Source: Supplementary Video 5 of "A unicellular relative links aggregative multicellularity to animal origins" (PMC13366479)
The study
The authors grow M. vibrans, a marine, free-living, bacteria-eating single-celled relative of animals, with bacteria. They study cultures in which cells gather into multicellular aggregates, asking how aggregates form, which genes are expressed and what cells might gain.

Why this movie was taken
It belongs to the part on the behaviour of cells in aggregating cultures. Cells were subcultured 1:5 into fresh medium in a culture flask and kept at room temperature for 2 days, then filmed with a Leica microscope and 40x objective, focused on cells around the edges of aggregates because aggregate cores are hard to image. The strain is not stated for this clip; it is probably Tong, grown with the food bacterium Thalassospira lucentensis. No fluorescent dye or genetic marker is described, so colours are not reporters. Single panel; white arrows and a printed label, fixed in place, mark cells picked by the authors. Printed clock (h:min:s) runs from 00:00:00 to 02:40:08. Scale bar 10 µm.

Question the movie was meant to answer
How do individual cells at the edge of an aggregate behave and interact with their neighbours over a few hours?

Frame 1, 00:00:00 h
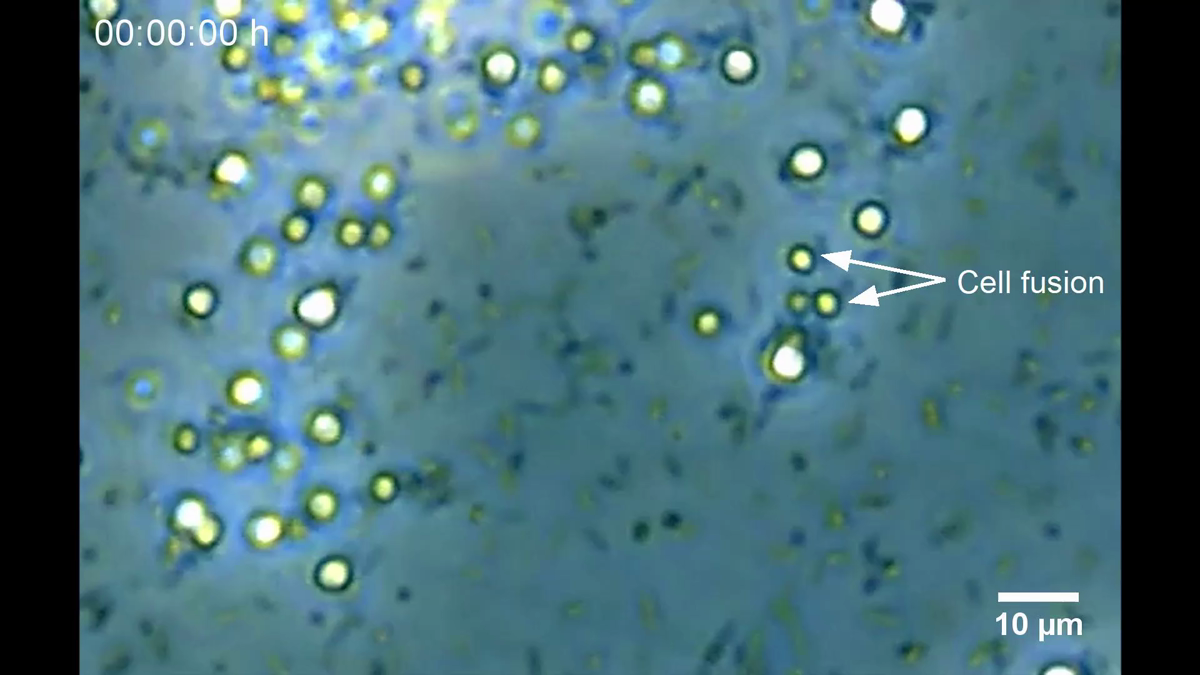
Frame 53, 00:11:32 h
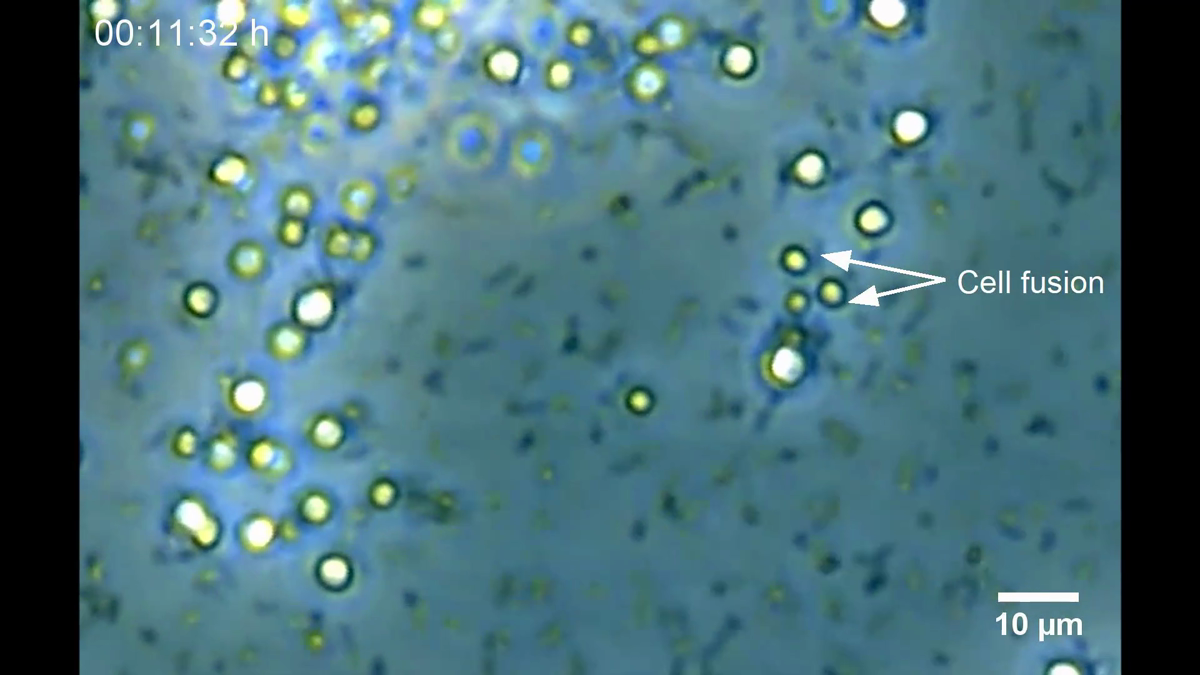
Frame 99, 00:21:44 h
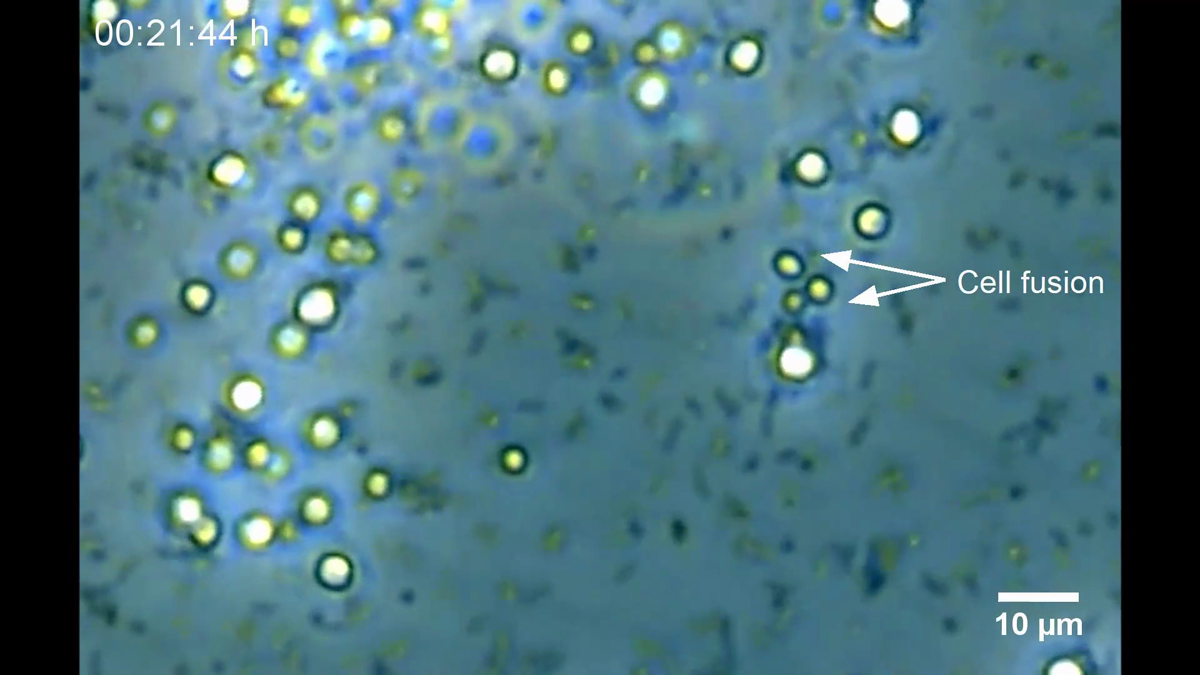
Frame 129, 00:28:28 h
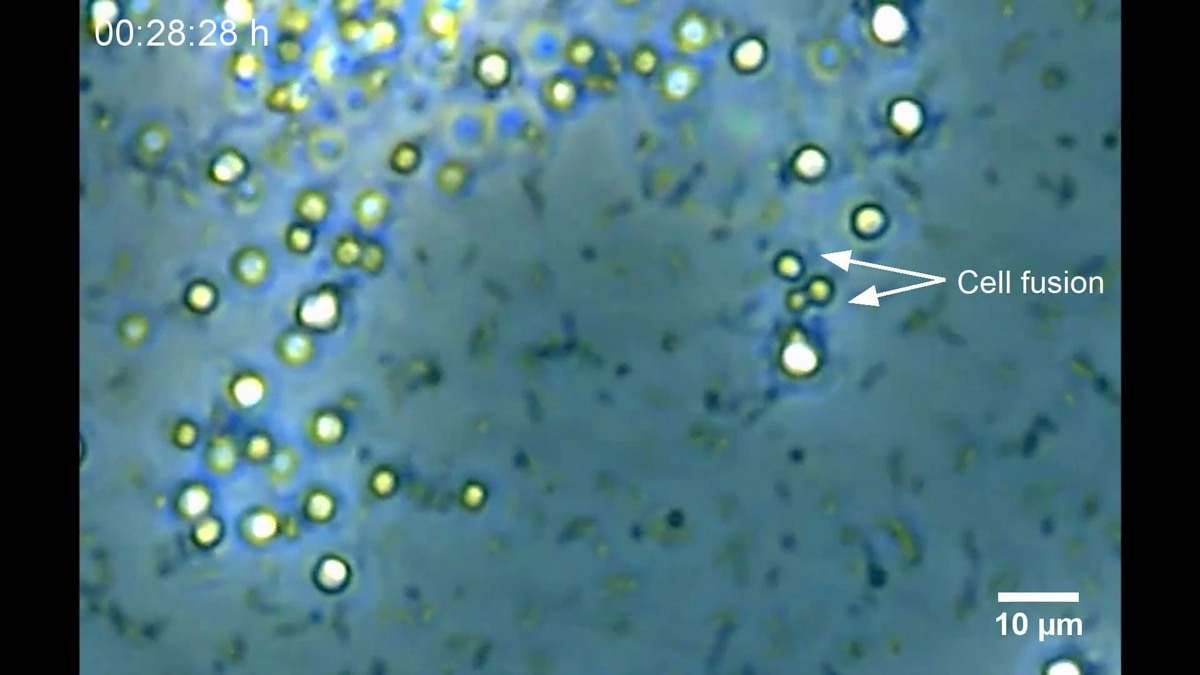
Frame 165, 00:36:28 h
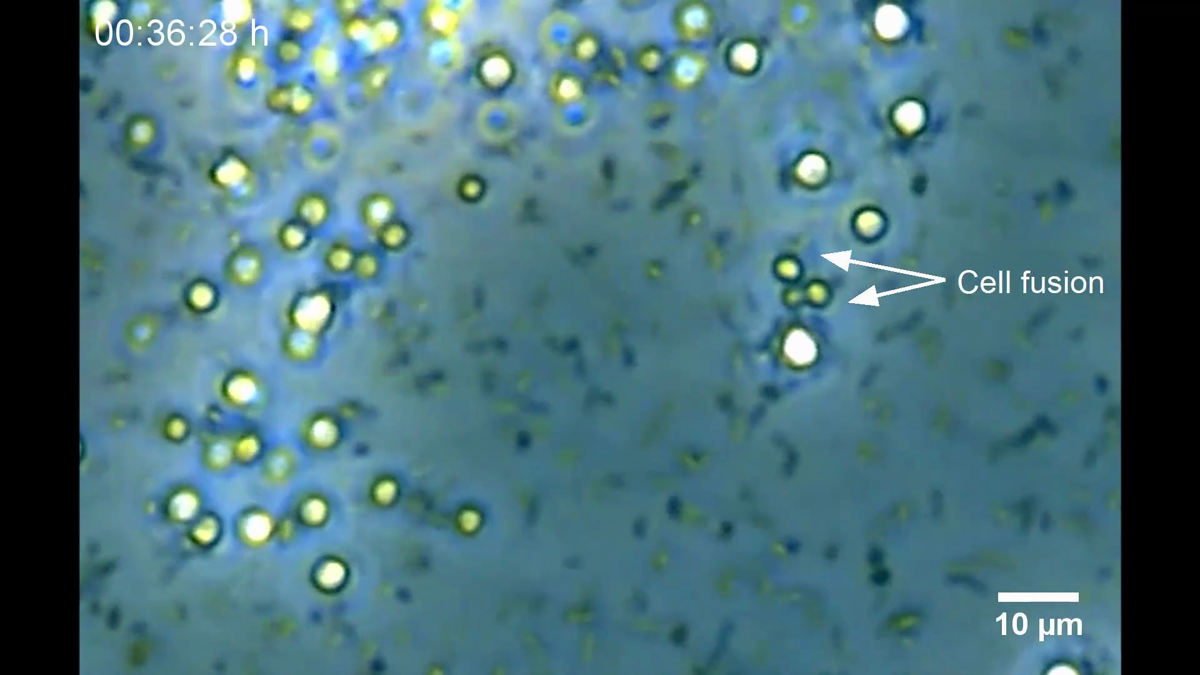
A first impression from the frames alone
A third cell in close proximity is excluded from the fusion. Seen: the companion lies against or between the partners before and during the merger, closer to the lower cell than the upper partner is for much of that time. It stays outside and is still separate at 02:40. Inference: proximity is not enough, so competence may depend on cell state, mating type, kinship, size or a fusogen on only some cells. One case cannot separate these.

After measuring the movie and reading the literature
Overlapping neighbour stays out of a cell fusion
A small cell overlapped one of two fusing cells in the image for about 24 minutes without joining them, but three other overlapping pairs picked out in the same film also stayed separate, so this single case says little about how partners are chosen.

What this movie cannot test comes first: it has no height information, no markers and no usable census of contacts, so neither true contact nor the cause of non-fusion can be established. What follows rests on one fusion and one companion.

Two similar cells at the edge of a Ministeria aggregate fuse while a third, smaller cell beside them stays separate. In 108 of 108 samples (frames 1-215) the companion is nearer the lower partner than the upper partner is. It starts 3.6 µm away, moves to 4.5 µm with a dark gap, and from about frame 107 lies 2.8-3.3 µm away with the outline between them mostly lost, for about 24 minutes before the partners join. The partners keep a dark gap until about frame 211, form a dumbbell by 219-223 and a rod by 227. The product rounds up and leaves; the companion remains to the last frame.

The companion is smaller and dimmer (core 1.52 against about 2.0 µm), and its junction with the lower cell is bright rather than dark. Two objects at different heights would look like this, so projected overlap does not prove contact. After fusion it stays 3.8-4.4 µm from the product for about 25 minutes, more than the summed radii, so that period is proximity only.

Is this exclusion, or simply what neighbours do? Of five close pairs I examined, one fused and four did not: the companion pair, one measured pair whose outline is lost in samples totalling about 135 minutes, and two judged by eye. The authors report one clear fusion among about 216 cells. This favours ordinary non-fusion, but weakly: pairs were chosen by eye, the measured pair is closer than 3.2 µm for only 44 minutes, some members differ in focus, and the authors' count is of cells, not contacts.

One measurement points the other way. The fusing partners bridged at 4.0 µm, farther apart than the companion lay from the lower cell. That fits a difference in competence. But filopodia are unresolved, so the partners' contact may have begun earlier than the visible gap suggests.

The reader's modest inference, that proximity is not enough, is supported for this one case. Mating type, kinship, size and fusogen are untested.

The passages I read in the paper, supplement and review file do not mention the companion; the Fig. 6g image could not be opened. Fusion limited to two partners is known in fission yeast and, with mating types, Chlamydomonas; unrestricted fusion is known in Dictyostelium and many-cell merging in Syssomonas. Other movies opened cannot test it. Real, ordinary, of low interest without a height-resolved contact census and nuclear stain.

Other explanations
(a) Companion at another height, no membrane contact. For: dimmer, bright rather than dark junction; it and the lower cell dim together at frames 181-211, so focus shifts. Against: fairly sharp outline. About 40% as a contributor; overlaps with the main reading. 
(b) Real competence difference (mating type, cell cycle, fusogen). For: partners are alike in size and brightness and join minutes after the gap closes, bridging at 4.0 µm, while the companion at 2.8-3.3 µm does not. Against: n = 1; filopodia are unresolved, so the partners' first contact time is unknown and the contrast of minutes with 24 min may be false. About 20%. 
(c) Block after fusion. For: stays within 4.4 µm of the product about 25 min. Against: had already failed to fuse; spacing exceeds summed radii after fusion. About 5%. 
(d) Not Ministeria, or a dying or tethered cell. For: smaller, dimmer, nearly stationary. Against: bright core and dark rim like the others, larger than the bacteria. About 10%. 
(e) Splice, tracking or label artefact: no support.

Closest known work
Nearest: PMC13366479 (source, opened in passages): same event and the low count; the third cell is not discussed in what I read. 
PMC7815208 (opened): fission yeast zygotes block a third gamete; same two-partner outcome, but shown with mutants and acting after fusion. 
PMC8777248 (opened): Chlamydomonas and Tetrahymena pair by mating type; in Chlamydomonas HAP2, FUS1 and MAR1 are degraded after fusion as a possible block to polygamy. 
PMC6369745 (opened): Dictyostelium gametes fuse promiscuously; states that syngamy elsewhere is tightly controlled. Opposite outcome. 
PMC7147346 (opened): Syssomonas, a holozoan, merges many cells into syncytium-like structures. Opposite outcome. 
Left as new: only the timing and distances for one non-fusing neighbour in Ministeria. My searches found no paper on partner choice there.

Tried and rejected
Automatic base rate of close pairs: rejected, saturated cells gave false double peaks. Two-peak tracking of the lower-left pair and the doublet: collapsed onto one cell in 89% and 73% of frames, so their numbers are discarded and only the pictures used; it worked on the third pair and reproduced the companion-lower distance. Global drift: ambiguous because cells move; pairwise distances do not depend on it. Cytoplasmic bridge from the lost outline: not favoured, since companion and product later part cleanly. Block after fusion: poor timing.

